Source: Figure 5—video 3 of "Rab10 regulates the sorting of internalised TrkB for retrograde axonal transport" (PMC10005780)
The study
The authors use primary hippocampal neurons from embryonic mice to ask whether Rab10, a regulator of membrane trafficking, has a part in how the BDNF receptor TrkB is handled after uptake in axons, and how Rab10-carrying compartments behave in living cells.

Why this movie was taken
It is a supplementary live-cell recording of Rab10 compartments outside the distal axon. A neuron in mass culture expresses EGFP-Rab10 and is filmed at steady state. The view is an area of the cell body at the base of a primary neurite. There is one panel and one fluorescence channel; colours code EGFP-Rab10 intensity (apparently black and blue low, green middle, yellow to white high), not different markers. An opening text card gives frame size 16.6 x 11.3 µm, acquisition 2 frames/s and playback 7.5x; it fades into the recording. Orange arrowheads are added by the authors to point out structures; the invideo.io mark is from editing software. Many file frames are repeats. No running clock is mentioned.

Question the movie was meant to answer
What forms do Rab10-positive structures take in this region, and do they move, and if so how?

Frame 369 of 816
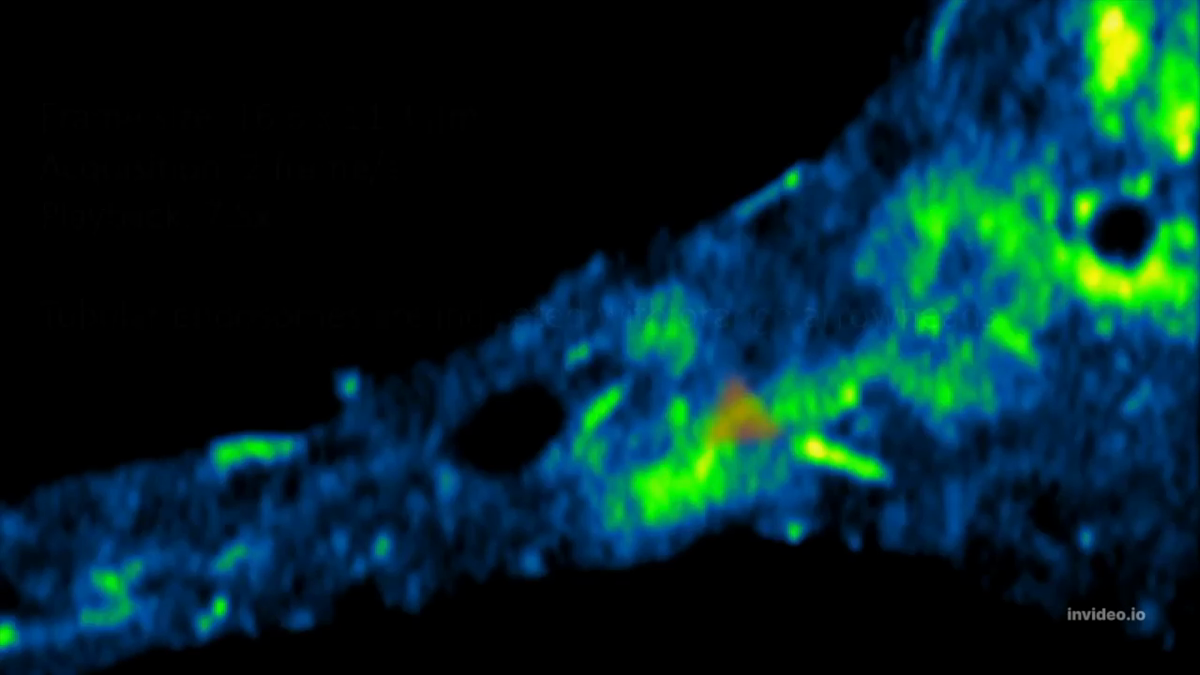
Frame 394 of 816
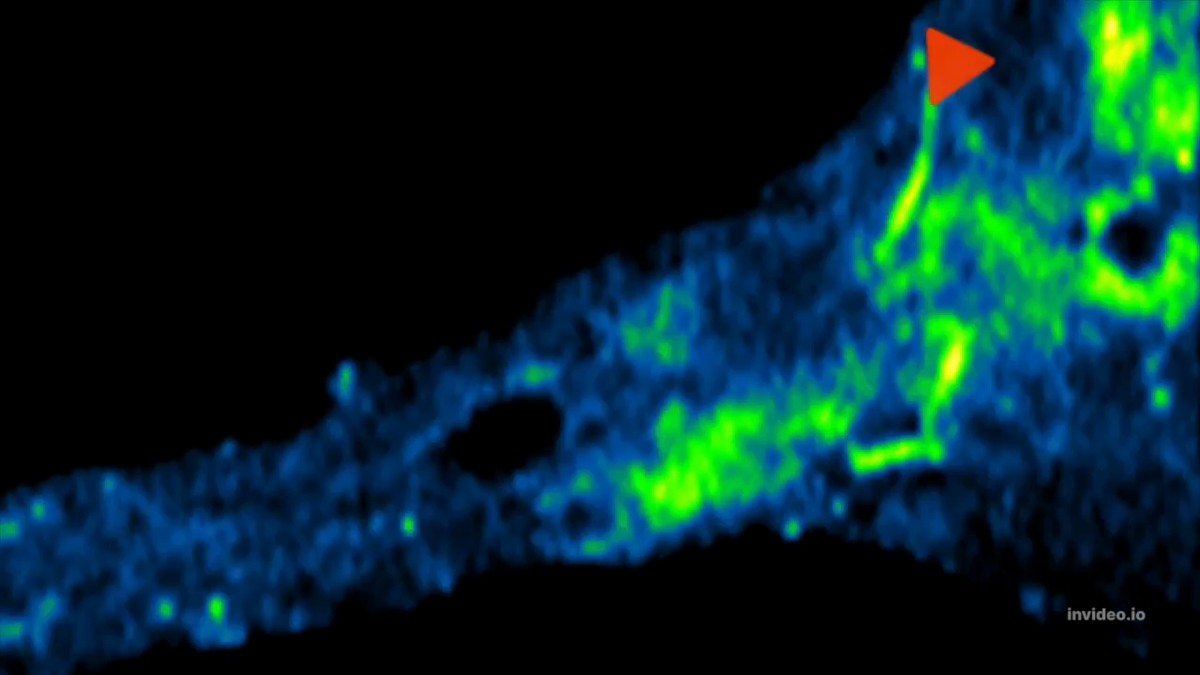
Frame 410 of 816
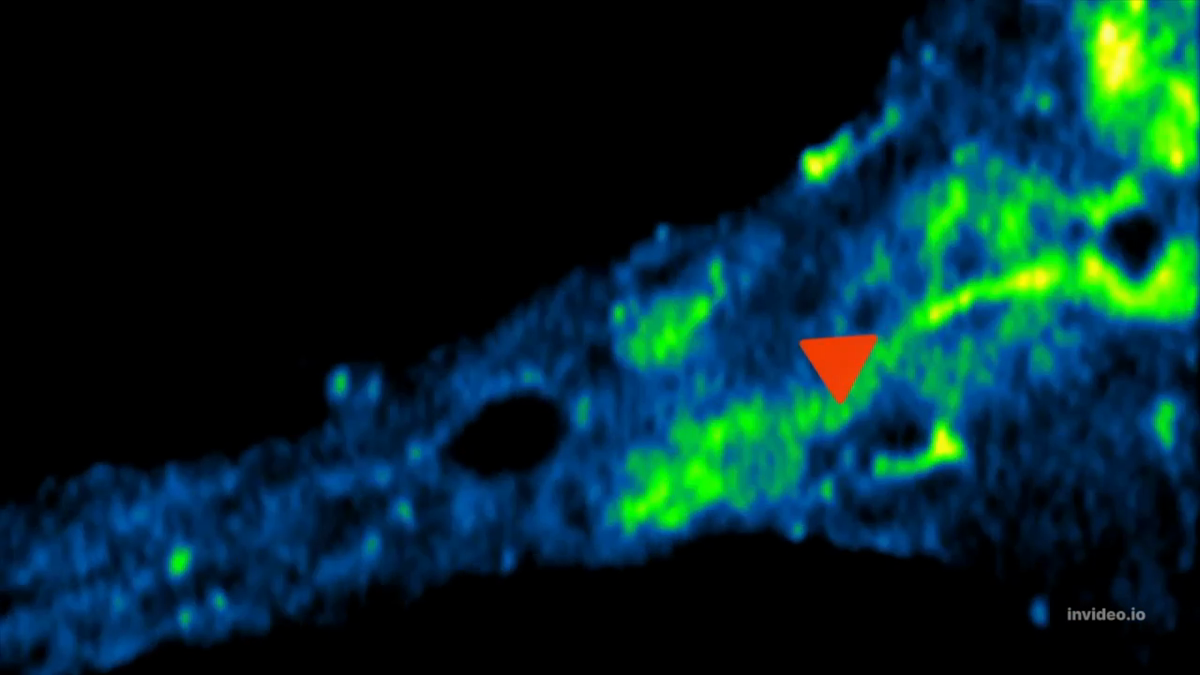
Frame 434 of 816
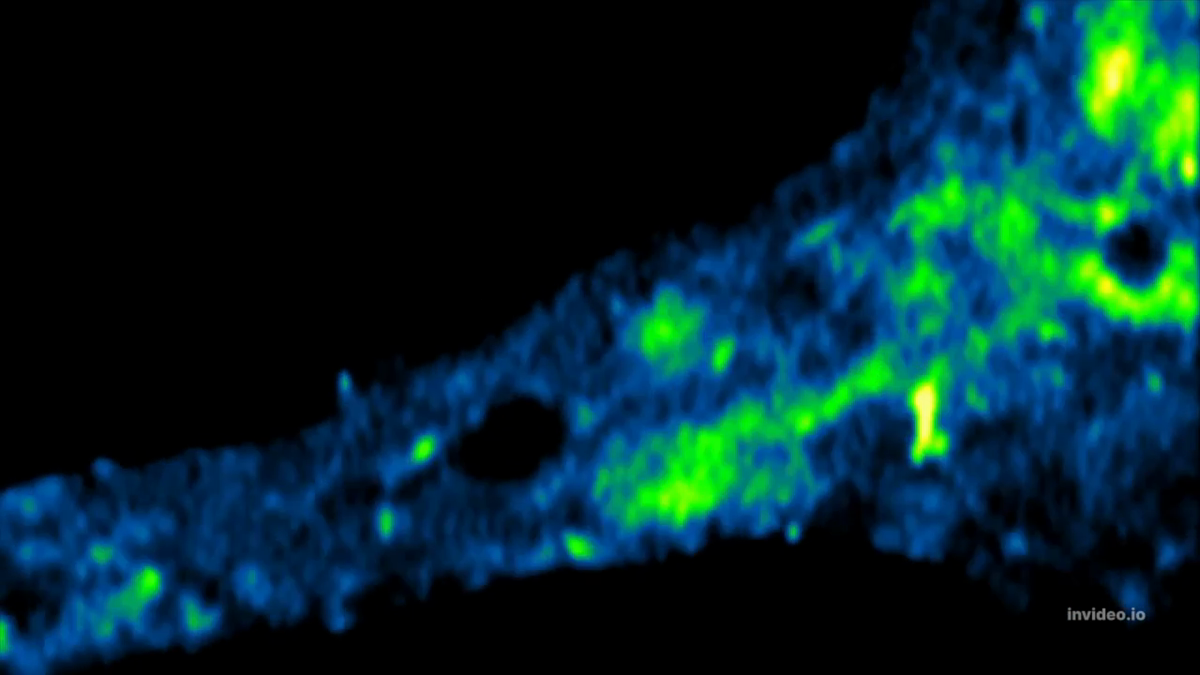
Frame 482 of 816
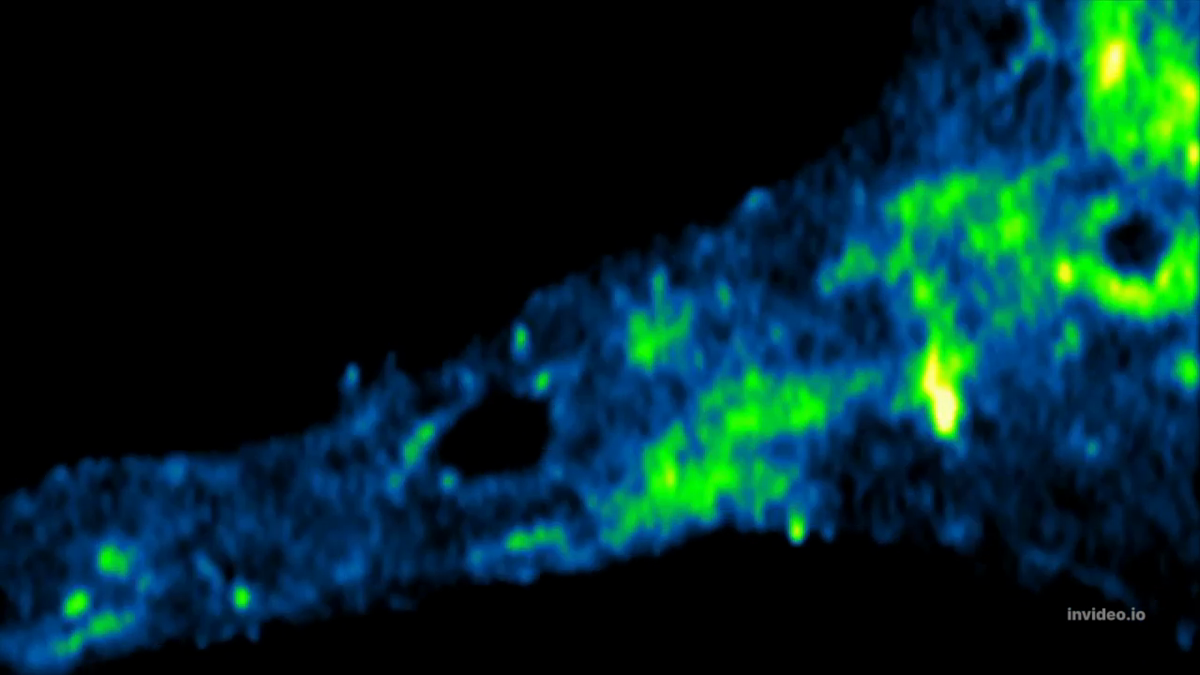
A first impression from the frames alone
The crescent brightens and becomes more one-sided over the recording without closing around the organelle. Seen: early on (369–437) the organelle has a moderate crescent on one side plus separate Rab10 puncta near its opposite rim. From about 599 and strongly at 707–815, the crescent is brighter and sharper, its horn on the neurite side is often the brightest part, and the opposite rim is poor in signal. The mesh above dims over the same period, so a uniform gain in brightness does not explain it. Inference: Rab10 membrane or active Rab10 accumulates at one contact face. Known from other cells: Rab10 has been linked to membrane extension around lipid droplets during lipophagy and to recruitment onto stressed lysosomes. This could be a polarized contact or a stalled engulfing membrane, or simply membrane crowded against an obstacle.

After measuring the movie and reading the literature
Rab10 crescent brightens as its neighbour appears larger
A crescent of Rab10 beside one small dark body in one neuron becomes brighter and more lopsided over 100 seconds, but the dark body appears to grow and blacken at the same moment and other dark gaps enlarge too, so a slowly shifting focus is the likeliest, though unproven, cause.

The decisive test cannot be run: no z-stack, focus record or unrelated marker accompanies this movie. What follows concerns one crescent on one body in one cell.

Deep in the soma a round, Rab10-free body about 0.6-0.8 µm across rests on a crescent of EGFP-Rab10 membrane. The first reader saw the crescent brighten and become more one-sided without closing, and suggested accumulation at a contact face.

The trend is in the pixels. With colours converted to intensity and repeats removed, the crescent holds near 143 for 37 s and then rises to about 175; the opposite rim falls from 90 to 43. The body is never enclosed. The claim that the neurite-side horn becomes the brightest part fails: it usually leads at the start, not at the end.

Is the gain local? In absolute terms, yes. Of 85 tiles over the cell, one gains as much, and it overlaps the crescent itself; by ratio, 13 of 85 match it. The top-right perinuclear patch gains a similar fraction overall, but about 18 s earlier, and hardly changes while the crescent makes most of its rise. Brightening is therefore not a uniform effect.

The body nevertheless changes in step. Its area doubles and its centre blackens, passing midpoint at 52 s, against 51 s for the crescent. Three of three measured voids enlarge, other dark area within the cell more than doubles, and the whole low-resolution pattern drifts smoothly from early to late form. A section moving through the soma would do this: a small sphere looks larger and blacker nearer its widest plane, and a membrane pool already on one side looks brighter. That is inference. Against it, one void enlarges well before the crescent brightens, another peaks and then shrinks, only 37 of 85 tiles brighten, and detrended coupling of crescent and hole is weak.

One-sidedness also has an earlier part. The opposite rim fades from 88 to 68 by 20-25 s, when Rab10 puncta beside it disappear. This could be ordinary endosome traffic or the same shift.

The paper uses the movie to show moving Rab10 tubules and does not mention the crescent; nine figures viewed do not show it. The two other movies show axons and cannot test it. The nearest paper opened describes unclosed Rab10 cups in macrophages, a different event.

Verdict: a real intensity trend in one object. A shifting focal plane is the likeliest cause, about even odds; rearrangement, swelling and true local accumulation remain open. The interpretation cannot be decided from this movie.

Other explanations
1. Ordinary membrane rearrangement around a stationary obstacle, about 23%. FOR: Rab10 puncta beside the far rim in early frames are gone later; opposite-rim signal falls from 88-90 to 68 by 20-25 s, well before the crescent rises; a tubule joins the crescent at frame 411. AGAINST: does not explain the body's growth and blackening. A single-step fit puts the opposite-rim change at 53 s rather than 20 s, so the fall has several parts.
2. Local Rab10 accumulation at one face or a stalled engulfing membrane, about 14%. FOR: largest absolute gain of 85 tiles, the only equal being its own tile; rise against the neck patch; edge-referenced rise. AGAINST: synchronous apparent growth of the body, no advance of the horns, no identity marker, one event.
3. Real swelling of the body, pressing membrane into a brighter layer, about 10%. FOR: growth and brightening share a midpoint. AGAINST: other voids grow as well; radius is close to the resolution limit (inference).
4. Display scaling or bleach correction alone, about 3%. FOR: flat whole-cell mean, top percentiles up while the median falls. AGAINST: unequal regional changes; saturation at most 1.5%.

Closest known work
Nearest opened: PMC8203412 (keyword read). Live imaging in RAW264 macrophages: macropinocytic cups that fail to close turn into Rab10-positive tubules. Same: live Rab10, an unclosed cup, Rab10 tubules. Differs: induced surface cups, not a crescent on a pre-existing body in a neuron. What would be left as new is a slowly brightening, non-closing Rab10 crescent in a neuronal soma, in one object and with focus not excluded.
PMC10791558 (opened by keyword): lysosomal stress raises LRRK2-dependent Rab10 phosphorylation; no crescent in the passages read.
PMC10726543 (opened by keyword): Rab10 in fixed brain; no crescent in the passages read.
Abstract listing only: PMC7221108 (LRRK2 brings RAB8 and RAB10 to maturing phagosomes); PMC12459091 (LRRK2-driven lysosomal tubulation); PMC7948492 and PMC4894640 (tubular recycling endosomes).
The Rab10-lipophagy link named by the first reader was not retrieved in three searches and remains an untested lead.

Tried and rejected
My first draft said the brightening was mostly non-specific because the top-right patch gained a similar fraction. The timing and tile tests went against that, so it is narrowed and the focus explanation lowered from 65% to 50%. The draft also said other voids emerge together with the crescent; at least one precedes it, so that is withdrawn. A sharp 18 s step in the opposite rim is replaced by a gradual fall. Three trackings of the neurite-side hole failed; a mask-based measure works in 200 of 200 frames. Fixed-radius rims alone rejected because the hole grows. Global gain alone rejected. Saturation too small. Correlations come from smooth trends in one object and have no independent sample size.

